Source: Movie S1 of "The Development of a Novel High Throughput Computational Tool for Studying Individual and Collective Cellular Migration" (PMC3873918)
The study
The authors built Pathfinder, software that tracks fluorescent nuclei in time-lapse videos and reports each cell's speed, direction and changes of direction. They test it on two cultured human cell lines, with and without added ligands.

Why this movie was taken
It shows one of those lines, MDA-MB-231, plated at low density (average 300 cells/mm²) on a 2D surface. The cells stably express the nuclear marker mCherry-histone H2B, so each white spot is nuclear signal; cell bodies and edges are not visible. Three labelled panels: Mock (no ligand, top left), TGF-Beta (100 pM, top right) and EGF (100 nM, bottom right); the bottom left is blank. Wide-field fluorescence, 10× objective, 37°C, one frame every 7 min; the printed clock (h:min) runs from 00:00 to 34:53. The paper describes tracks over 0 to 35 h after ligand addition. No scale bar; the acquired pixels were 1.314 µm, but the movie may be resized.

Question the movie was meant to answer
How do these cells move over time under each treatment, and do speed or straightness of movement differ between the panels?

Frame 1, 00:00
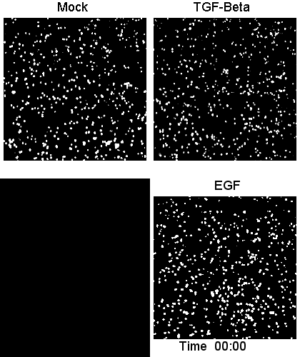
These are MDA-MB-231 cells, a human triple-negative breast cancer line known to be mesenchymal and to lack classical cadherins (PMC2656544), so neighbours hold each other weakly and each cell can crawl largely alone. A crawling cell pushes out an actin-driven front, grips the substrate through integrins and pulls up its rear with myosin, carrying the nucleus along. H2B-mCherry sits in chromatin, so each nucleus reports its cell's position, and could also reveal division, but not protrusions or contacts.

The experiment asks how two ligands alter this crawling. In other work, EGF signals through EGFR within minutes to PI3K, ERK and Rho-family GTPases; in this line its effect on Transwell migration needed Rho, not Rac or MAPK (PMC3819718). TGF-beta acts largely through Smad-dependent transcription over hours. The line also carries activating KRAS and BRAF mutations, so mock cells probably already move without added ligand.

At the start, the cells in all three panels lie mostly as single, scattered nuclei with open substrate between them, leaving room to migrate. Cell numbers are similar, with EGF only slightly ahead, and all three panels are denser in the lower half, so collisions may be more frequent there whatever the treatment. TGF-beta nuclei look somewhat smaller, but at time zero that more likely reflects plating, focus or thresholding than a response. One frame cannot show speed or direction.

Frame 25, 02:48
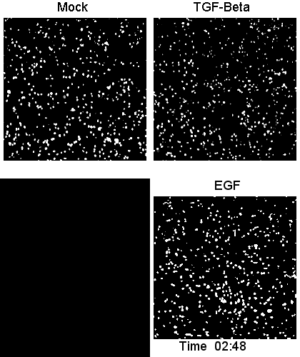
The cells in all three panels are crawling, mock included, but those given EGF soon move fastest. For about the first half hour the panels are alike; then EGF cells speed up within the first hour, and from 00:30 to 02:48 they go roughly 1.3 times as far as mock cells in the same time. An onset this fast fits direct EGFR signalling to the actin machinery, which needs no new transcription; H2B cannot show which GTPase acts. Mock movement supports the expectation that this KRAS/BRAF-mutant line migrates without added ligand.

TGF-beta cells are at this stage a little slower than mock, about 0.85 times. With one well each this may be a plating difference; a transcriptional response would hardly show yet.

Neighbours move different ways with no shared drift, as expected if each cell sets its own front and no gradient guides it. Small groups also loosen. The compact clump in the upper middle of the TGF-beta panel has dispersed, and the one right of centre in the EGF panel has opened out, fitting weak cell-cell adhesion. A dense mock group near the bottom persists. EGF-treated cells have also entered the sparse strip along their top edge.

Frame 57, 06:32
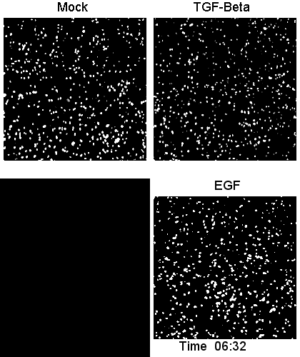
The cells keep crawling in all three panels, and those given EGF remain the fastest, covering about 1.3 times the mock distance. Neighbours swap while the broad pattern of crowded and sparse areas largely survives. In mock, the dense group near the bottom and the looser one right of centre both remain, as does the crowded lower-middle region under EGF. This fits cells that hold a direction for tens of minutes and then turn: such paths scramble neighbours within hours but even out density slowly.

The EGF group right of centre tightens and loosens while remaining recognisable, so the earlier opening out was rearrangement rather than lasting dispersal. Its cells probably touch, turn and separate, though contacts are invisible here.

TGF-beta cells are catching up: they began slower than mock and by now move about as far. A gradual rise over several hours is the timing expected of Smad-driven transcription, but at this size recovery from plating could also explain it.

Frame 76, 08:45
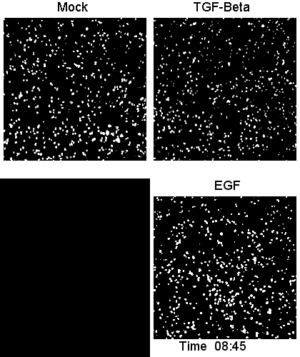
The cells are still crawling individually, and those given EGF turn over fastest because they move fastest, now about 1.4 times the mock distance. Their group right of centre spreads into a looser band over about an hour and the small rows of nuclei in the upper middle break up, while the crowded lower-middle region keeps its place but changes its internal arrangement. Cells therefore probably keep entering and leaving that region, rather than being held there by firm adhesion.

Mock cells show a mixture: most relocate, but the dense group near the bottom and one large nucleus near the left edge stay put. The bottom group contains large or merged nuclear signals, perhaps touching cells, recent daughters or poorly motile cells; H2B at this resolution cannot separate these.

The EGF advantage fits sustained EGFR-driven motility. Crowding is a poor alternative, because EGF cells lead mock cells with equally many neighbours. TGF-beta cells have drawn level with mock and perhaps just passed them, while exchanging neighbours around a persistent lower-middle gap without a common direction.

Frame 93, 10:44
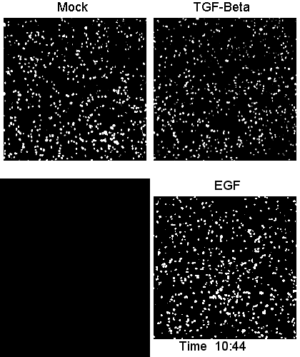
The cells are still crawling independently, and under EGF local groups form and dissolve within one to two hours as cells keep moving about 1.4 times as far as mock. A group in the upper left draws into a tight double row by about 09:06 to 09:27, then scatters until it is barely recognisable by 10:44. Over the same period, cells upper right of centre gather into a short chain. Such brief groupings fit motile cells that meet, perhaps touch, and crawl apart without stable cadherin junctions. The crowded lower-middle region persists but becomes a flatter, looser band, so its cells are also rearranging.

Mock cells relocate too, and even the dense bottom group changes internally while holding its place, which argues against a fully immobile clump. TGF-beta cells have partly occupied the lower part of their lower-middle gap, as random crawling into open substrate would produce.

No panel shows shared drift. TGF-beta cells have sped up since the start and now at least match mock cells, though the difference between these two panels is still within the scatter.

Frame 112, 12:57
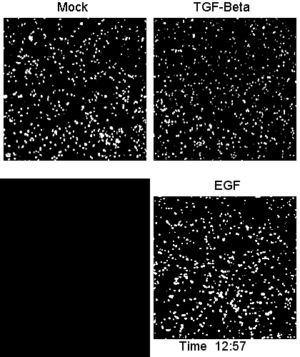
The cells keep crawling singly, and TGF-beta cells have now clearly overtaken mock, going about 1.15 times as far. A rise this slow, from below mock at the start, suits a response that needs Smad-driven transcription; other work also found that TGF-beta makes MDA-MB-231 cells travel farther (PMC4343191). They form small, loose groups at the left and lower middle, with no shared direction.

EGF cells remain fastest, at about 1.5 times mock, and show how long a chance grouping can last even so. The chain upper right of centre stays recognisable until about 12:15, though its shape keeps changing, then breaks up by 12:57. The crowded lower-middle region persists, now with a short line of nuclei at its lower right, while an open patch above it stays largely unfilled for about an hour. Even these motile cells fill space slowly when they keep turning.

Mock cells also regroup: a small cluster gathers just right of centre, and the persistent bottom group opens into a looser, partly ring-like arrangement, further evidence that its cells can move.

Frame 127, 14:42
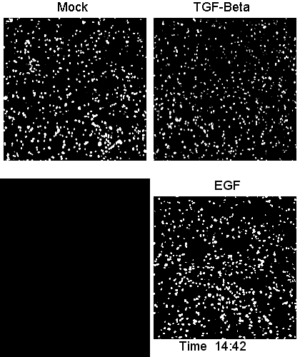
The cells keep crawling singly, and the panels now diverge from both sides: mock cells have begun to slow, TGF-beta cells still gain, and EGF cells hold a steady fast pace. TGF-beta cells go about 1.3 times and EGF cells about 1.65 times as far as mock. The ligands therefore probably sustain motility that unstimulated cells lose, perhaps as factors in the medium run down.

Groups in all three panels are temporary. Under EGF, the tight knots in the crowded lower-middle region loosen into a more even spread. A diagonal line of nuclei appears across its upper part by about 14:28 and is already less distinct at 14:42. With no shared direction around it, this line is more likely a chance alignment than cells following a leader. The open patch above stays mostly empty.

Under TGF-beta, the loose groups at the left and lower middle have largely scattered, so they were passing encounters rather than a ligand-induced change in adhesion. In mock, cells at the upper left draw into a compact group from about 14:07, while the persistent bottom group stretches partly into a line, so regrouping alone cannot be credited to EGF.

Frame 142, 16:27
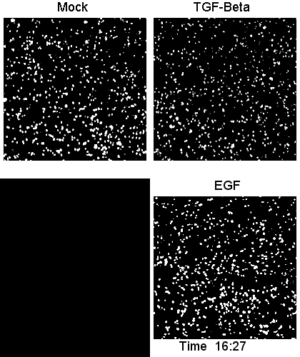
The cells keep crawling singly, with EGF cells going about 1.5 times and TGF-beta cells about 1.3 times as far as mock. The order holds among cells with equally many neighbours, so local density does not explain it. TGF-beta cells are thus showing the late rise in motility expected of a transcriptional response.

Under EGF the cells open and fill space at the same time. The diagonal line across the crowded lower-middle region is gone by 15:17, supporting a chance alignment rather than leader-following. Its cells then gather into a denser group, still present at 16:27, while a mostly empty strip opens above and to the right of it. Another loose group forms at the left edge by 15:17 and lasts over an hour. Meanwhile, cells enter the long-open patch near the centre, so frequent turning delayed its filling but did not prevent it. With no shared drift, these gaps and groups are probably local density fluctuations.

In mock, the compact upper-left group loosens and the line within the bottom group disperses, though that area stays crowded.

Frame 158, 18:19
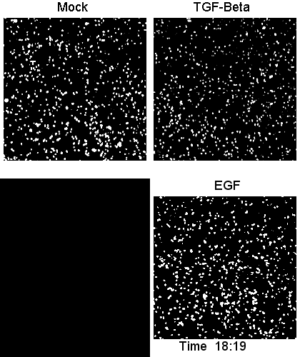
The cells keep crawling singly, and one EGF group shows that encounters can last longer than one to two hours even among the fastest cells. The left-edge group, present since about 15:17, tightens into a short, curved chain by 17:23 to 17:44, then loosens to a remnant by 18:19. Adhesion need not hold it: across the panel, neighbouring EGF cells part at least as quickly as cells moving independently would, so some chance groups will last this long.

Elsewhere under EGF, cells move into the empty strip above the crowded lower-middle region, which is partly filled by 18:19. That region breaks into smaller knots while keeping its place, consistent with local crawling and turning rather than a shared advance.

In mock, a diagonal gap opens beside the persistent bottom group, whose cells now line its edge, so unstimulated cells also clear and reshape space, though more slowly. TGF-beta cells now go about 1.4 and EGF cells about 1.6 times as far as mock. Neither ligand makes paths straighter; stimulated cells turn slightly more, so speed rather than steering is what changes.

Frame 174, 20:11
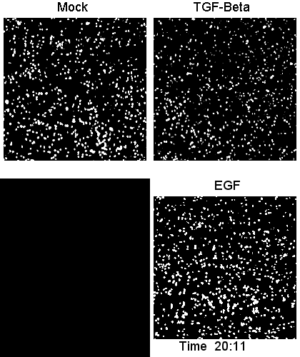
The cells keep crawling singly, and in mock the persistent bottom group reshapes most clearly. Its broad patch, still dense at 18:54, loosens by 19:36 and is drawn into a narrow, crooked chain by 20:11, while other cells enter the diagonal gap beside it. Unstimulated cells therefore rearrange even in the crowded area, although mock movement has by now fallen about 15% below its early level. The chain could reflect brief end-to-end contact or chance alignment; local flow is too weak to suggest that cells follow one another.

Under EGF, the empty strip above the crowded lower-middle region fills further, and cells move into the open patch at its lower right. The crowded region still holds its place while its knots re-form as short rows, so local exchange continues without a shared advance. A small group also gathers in the upper left by about 19:36 and remains at 20:11. EGF cells keep a steady pace, about 1.7 times mock.

TGF-beta cells stay somewhat crowded at the lower left and keep exchanging neighbours. At about 1.4 times mock, they have gained speed over most of the recording while the unstimulated cells lost it.

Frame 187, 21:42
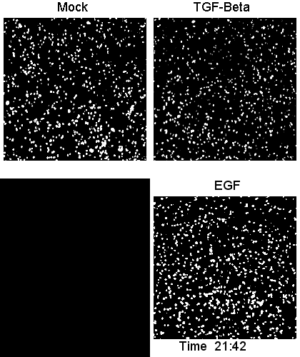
The cells keep crawling singly, and under EGF the tightest contacts come apart while the crowd around them remains. The short rows in the crowded lower-middle region, including a diagonal one still distinct at 20:39, break up by about 21:00, leaving a more even spread of nuclei. The knot at its right side stays recognisable throughout. Rows lost within about 20 minutes probably reflect brief side-by-side passage rather than stable junctions, while the lasting knot could involve slower cells or replacement of leavers by newcomers. The small upper-left group also scatters by 21:42.

In mock, the crooked chain loosens from about 21:00, leaving a smaller compact knot near the bottom with separate cells above it. This favours temporary alignment over a travelling file. A new tight group gathers at the right by 21:42, while the upper-middle one disperses.

TGF-beta cells thin out their lower-left crowding without shared drift, moving almost 1.5 times as far as mock and close to the EGF cells, which go about 1.7 times as far. Their approach to the EGF pace so late fits a slowly built response rather than rapid signalling to the front.

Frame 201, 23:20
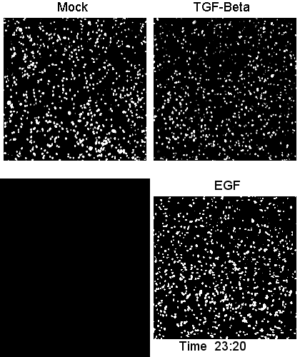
The cells keep crawling singly, but individuals differ in how far they go. In mock, several unusually large nuclear signals, one at the left edge and others around the persistent bottom group, stay almost in place for over an hour and a half while smaller nuclei around them relocate. One large signal in the bottom group has crept only slightly since the start, so slow cells probably help that crowded area keep its place. They could be enlarged or polyploid cells, touching cells or poorly attached ones; H2B alone cannot decide. Elsewhere in mock, the tight group at the right holds until about 22:31, then opens into a loose spread, another temporary encounter.

Under EGF, the knot at the right of the crowded lower-middle region opens into a curve by 21:56, then draws tight again by 22:45 and remains at 23:20. Its cells therefore move while staying close, although some may have been replaced. A short chain also gathers just right of centre by 23:06, still recognisable at 23:20.

TGF-beta cells now move at close to the EGF pace, about 1.5 times mock against about 1.65, and still exchange neighbours without shared drift.

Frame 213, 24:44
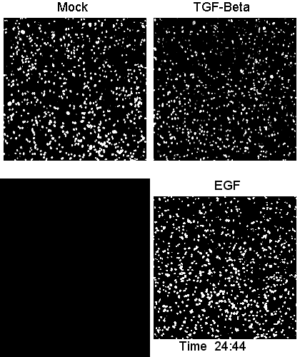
The cells keep crawling singly, and the slow minority in mock holds its place for at least three hours. The large nuclear signals at the left edge, just left of centre and around the bottom group barely shift from 23:20 to 24:44, while smaller nuclei around them rearrange. Two larger nuclei in the upper TGF-beta panel also stay nearly still, so slow cells are not peculiar to mock. They may be enlarged or polyploid cells that spread widely and rarely polarise, but H2B cannot show this.

Around them, mock cells gather into a tight group at the right edge and a short line at the lower left by 24:44.

Under EGF, the chain right of centre disperses, and cells in the crowded lower-middle region bunch by about 24:16, then partly loosen. The knot at its right is drawn into a short line beside a small gap by 24:44, though newcomers may have replaced its original cells.

The treatments still separate across this spread: a typical EGF cell goes about 1.8 times and a TGF-beta cell about 1.5 times as far as a mock cell, including among cells with equally many neighbours. Mock movement has fallen by about a quarter since the early hours, beyond what a few immobile cells could cause.

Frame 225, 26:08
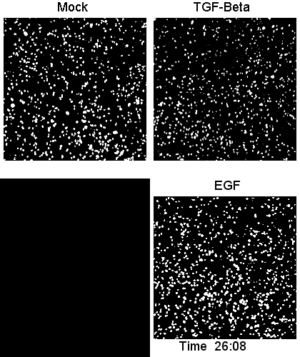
The cells keep crawling singly, and under EGF they lose one contact line while building new knots nearby. The short line at the right of the crowded lower-middle region lasts until about 25:12 and has broken up by 25:26. Around then a compact knot forms farther left and persists to 26:08, when a second is visible to its right. A mostly empty patch meanwhile opens right of centre. Local exchange of motile cells explains this without shared drift, although recent divisions could add to the knots.

In mock, the bottom group loosens, the lower-left line disperses and the right-edge group opens partly, while cells at the upper right form a loose arc. The large nuclei just left of centre and beside the bottom group still hardly move. Those at the left edge and upper left creep slightly, so they are slow rather than fixed.

TGF-beta cells keep changing neighbours at about 1.5 times the mock pace, against about 1.8 for EGF. Both their large upper nuclei and another large one toward the right stay in place among these motile cells, so the ligand does not mobilise every cell.

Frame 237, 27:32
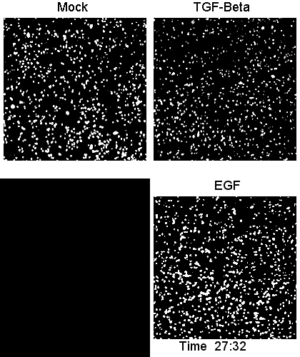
The cells keep crawling singly, and under EGF they trade one open space for another. They partly fill the patch right of centre by 27:32, while a narrow gap near the centre clears by 26:50 and stays open for about 40 minutes. With no shared drift, neighbours probably just turned away from it. Of the two knots in the crowded lower-middle region, the right one loosens by about 26:50. The left one changes shape but holds its place, now for about two hours, which fits replacement of leavers or cells that happen to stay close. Other cells bunch into a short row to its upper left by 27:18.

In mock, cells near the bottom arrange into a loose, partly ring-like group, as they did around 12:57. The large nuclei at the left edge, left of centre and beside that group hardly move, extending the slow behaviour to nearly six hours. The wider population is slowing too: mock cells now cover about two-thirds of their early distance, and EGF cells go almost twice as far.

TGF-beta cells loosen their lower-left crowding at about 1.6 times the mock pace. Their two large upper nuclei still hold their places.

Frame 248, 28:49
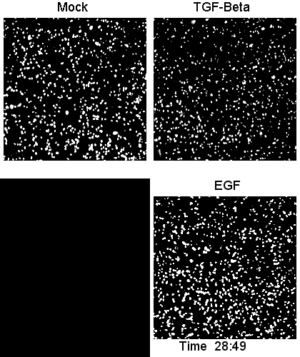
The cells keep crawling singly, and under EGF a long-lived knot in the crowded lower-middle region changes shape without breaking up. Its nuclei are drawn from a diagonal clump into a short, nearly horizontal row by 28:14, still present at 28:49. With this area now crowded for about three and a half hours among cells that move nearly twice as far as mock, replacement of leavers is likely. The row to its upper left lasts until about 28:21, then loosens, while a compact knot gathers above, left of centre, by 28:14 and persists. Other cells partly fill the narrow central gap, with no shared advance.

In mock, the ring-like bottom group breaks into smaller clusters, so that arrangement was again temporary. The large nuclei left of centre and beside this group still hold their places, while neighbours crowd around the one at the left edge.

TGF-beta cells exchange neighbours at about 1.6 times the mock pace. Their two large upper nuclei stay put, as does an equally large one toward the right, which has stayed near the same spot since the start, so some cells are immobile from the outset rather than becoming so.

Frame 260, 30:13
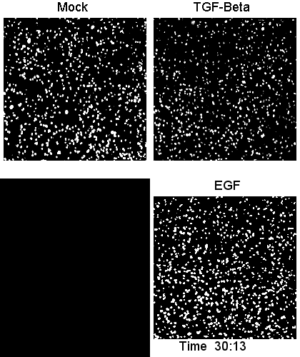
The cells keep crawling singly, and under EGF they disperse the long-lived knot in the lower-middle region. Its horizontal row bends into a diagonal by 29:03, cells there draw into a compact knot from about 29:17 to 29:45, and that knot loosens into a more even spread by 30:13. Nearly five hours of crowding therefore did not require stable junctions; exchange of cells remains the likelier explanation. The knot left of centre also opens, splitting by about 29:17 into two smaller parts that stay close together. With no shared drift, this looks like neighbours separating rather than an advancing group.

In mock, the bottom clusters bunch by 29:31, then partly loosen, while a group in the bottom right corner persists. Cells crowding the large left-edge nucleus move away, leaving it in place, so its slowness does not depend on those neighbours.

TGF-beta cells keep exchanging neighbours at about 1.5 times the mock pace, a little below their own best of some hours ago, while EGF cells keep theirs at about 1.85 times mock. The large upper TGF-beta nuclei and the one toward the right still hardly move.

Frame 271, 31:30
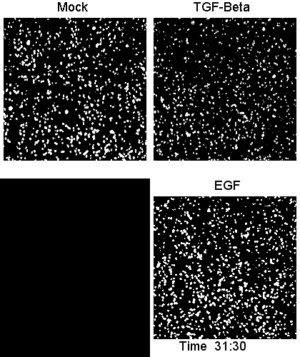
The cells keep crawling singly, and under EGF they show how brief some alignments are. A tight diagonal file in the lower-middle region at 30:27 is unrecognisable by 30:41, and another short file left of centre at 31:02 loosens by 31:16. Losses within about 15 minutes fit cells sliding past one another better than stable junctions, and suit cells that now move about twice as far as mock. A short line at the upper left lasts slightly longer, from about 31:02 to 31:16, before opening. By 31:30 a mostly empty patch lies right of centre while cells crowd the left edge, again without shared drift.

In mock, cells at the upper left form a loose arc, and the group in the bottom right corner persists. The large nuclei at the left edge and left of centre still hardly move, so their slowness now spans nearly ten hours. Smaller mock nuclei have slowed as well, to under two-thirds of their early distance.

TGF-beta cells form a short, crooked chain right of centre by 31:30, so such alignments are not peculiar to EGF or mock. Their large upper nuclei stay put, while the population still goes about 1.6 times as far as mock.

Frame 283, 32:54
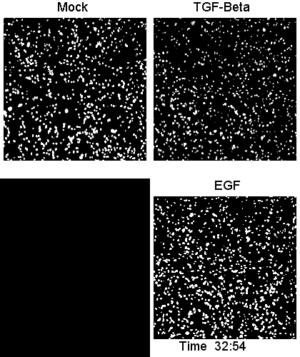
The cells keep crawling singly, and under EGF they show short and longer encounters side by side. A short row in the upper left draws into a tight knot by 32:12 and loosens by 32:26, while a small group at the upper right holds together throughout, tightening into a near-vertical line by 32:40. The brief knot fits cells meeting and turning away; the lasting group could be a chance cluster or daughters staying close, which H2B at this resolution cannot separate. The patch right of centre stays mostly open for about an hour, with cells gathering along its right side, then shrinks by 32:54 as neighbours enter without shared drift.

In mock, cells near the bottom draw into a crooked chain by 32:54, as they did around 20:11. The large nucleus left of centre hardly moves, extending its slowness to about eleven hours.

TGF-beta cells keep a shortened form of their chain right of centre for over an hour, so their contacts can also last. Their upper large nuclei stay put. Both ligand-treated populations have eased slightly but remain well ahead of the slowing mock cells, EGF about twofold and TGF-beta about 1.6-fold.

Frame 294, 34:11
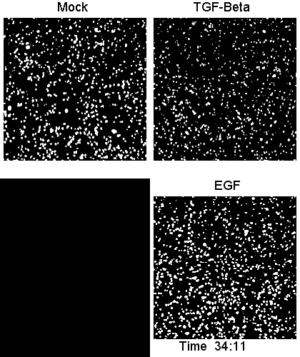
The cells are still crawling singly after 34 hours, and under EGF they again mix brief encounters with a lasting one. Cells in the upper left bunch by 33:22, are drawn into a short row by 33:57 and have separated by 34:11. The small upper-right group instead goes from a line to a compact knot, now together for over two and a half hours. That it keeps changing shape shows its cells are not immobile; chance, contact or daughters staying close could each keep it together. A tight group at the lower right opens from about 33:43, while cells crowd the lower-middle region again, without shared drift.

In mock, the crooked bottom chain breaks up, as its predecessor did, but the large nuclei left of centre and beside that group still hardly move.

TGF-beta cells lose their chain right of centre and gather loosely at the lower left. Their large upper nuclei stay put. The treatments are now far apart in pace: EGF cells go about 2.1 times and TGF-beta cells about 1.7 times as far as mock, mainly because unstimulated cells have lost about 40% of their early movement while EGF cells have lost little.

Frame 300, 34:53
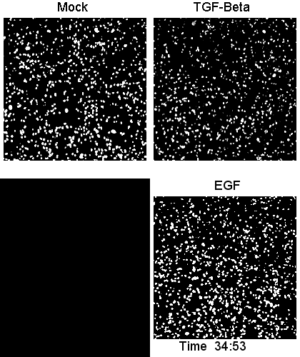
The cells are still crawling singly at the end of the recording, and under EGF they finally open the longest recent encounter. The upper-right knot is compact until about 34:25, then loosens by 34:39 and is a scattered set of nuclei by 34:53. Separation after about three hours argues against stable junctions. At the lower right, cells bunch into a crooked knot by 34:32 and loosen by 34:46, with others still crowded nearby at 34:53.

In mock, the large nuclei at the left edge, left of centre and beside the bottom group hardly move, as do the large upper ones under TGF-beta. Slow and motile cells therefore coexist to the end.

Over nearly 35 hours all three populations migrate without shared drift, but at different paces. EGF cells sped up within the first hour and stayed fast, ending at about twice the mock distance. TGF-beta cells started slowest, passed mock after several hours and end at about 1.65 times. Mock cells fell to just over half their early distance. Neither ligand straightened the paths.

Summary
MDA-MB-231 cells crawl by pushing out an actin-driven front, gripping the substrate through integrins and pulling up the rear, so each H2B-mCherry nucleus reports where its cell has gone. All three populations migrated, but with different time courses. EGF cells sped up within the first hour and stayed fast, as expected of direct EGFR signalling. TGF-beta cells began a little slower than mock, drew level by about 6 to 7 hours, were clearly faster by about 11 to 13 and peaked near 23, which fits a transcriptional response. Mock cells held their pace for about ten hours, then slowed to just over half.

No panel showed shared drift. Cells met, gathered and parted, some within about 15 minutes (EGF, 30:27 to 30:41) and others after about three hours (EGF left edge, 15:17 to 18:19). Neighbours parted at least as quickly as independently moving cells would, so these groups need no adhesion. Nuclei rose by about half in mock and TGF-beta and somewhat more under EGF. As many cells left as entered the central area, so the rise must come mainly from division.

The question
The movie answers most of it. Over about 40 minutes a typical EGF cell went 1.3 times as far as a mock cell in the first three hours, about 1.65 times around 20 hours and 2.1 times at the end. For TGF-beta the figures were 0.85, 1.4 and 1.65. The widening reflects mock slowing as well as stimulation. EGF cells were only slightly denser at the start, and from about eight hours the order of the three panels was the same among cells with equally many neighbours. Straightness differed little: stimulated cells turned slightly more than mock, so the ligands raise speed rather than steer. Other work also found that TGF-beta increases the distance MDA-MB-231 cells travel (PMC4343191). One field per condition cannot exclude well-to-well differences, and with no scale bar I give ratios only.

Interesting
1. Unstimulated cells slow down. Mock lost about 45% of its early movement, even at matched local density, so crowding is not the main cause. Loss of a factor from the medium is a guess. I am confident of the slowing but not of the reason; changing the medium, or adding EGF late, would test it.

2. The two ligands act on different clocks. In the companion HaCaT movie, nuclei under EGF also rearrange faster than mock from the start, while TGF-beta takes hours. I am fairly confident of the timing; blocking transcription, or a Smad reporter with tracking, would test the cause. For EGF, Rho rather than Rac or MAPK was needed for Transwell migration of this line (PMC3819718).

3. Slow cells with large nuclei. Several in mock barely moved, one large bottom signal creeping only slightly throughout, as did three under TGF-beta, one of them from the start. They could be polyploid, senescent, widely spread or touching cells. DNA content, a membrane marker and senescence staining would test this.

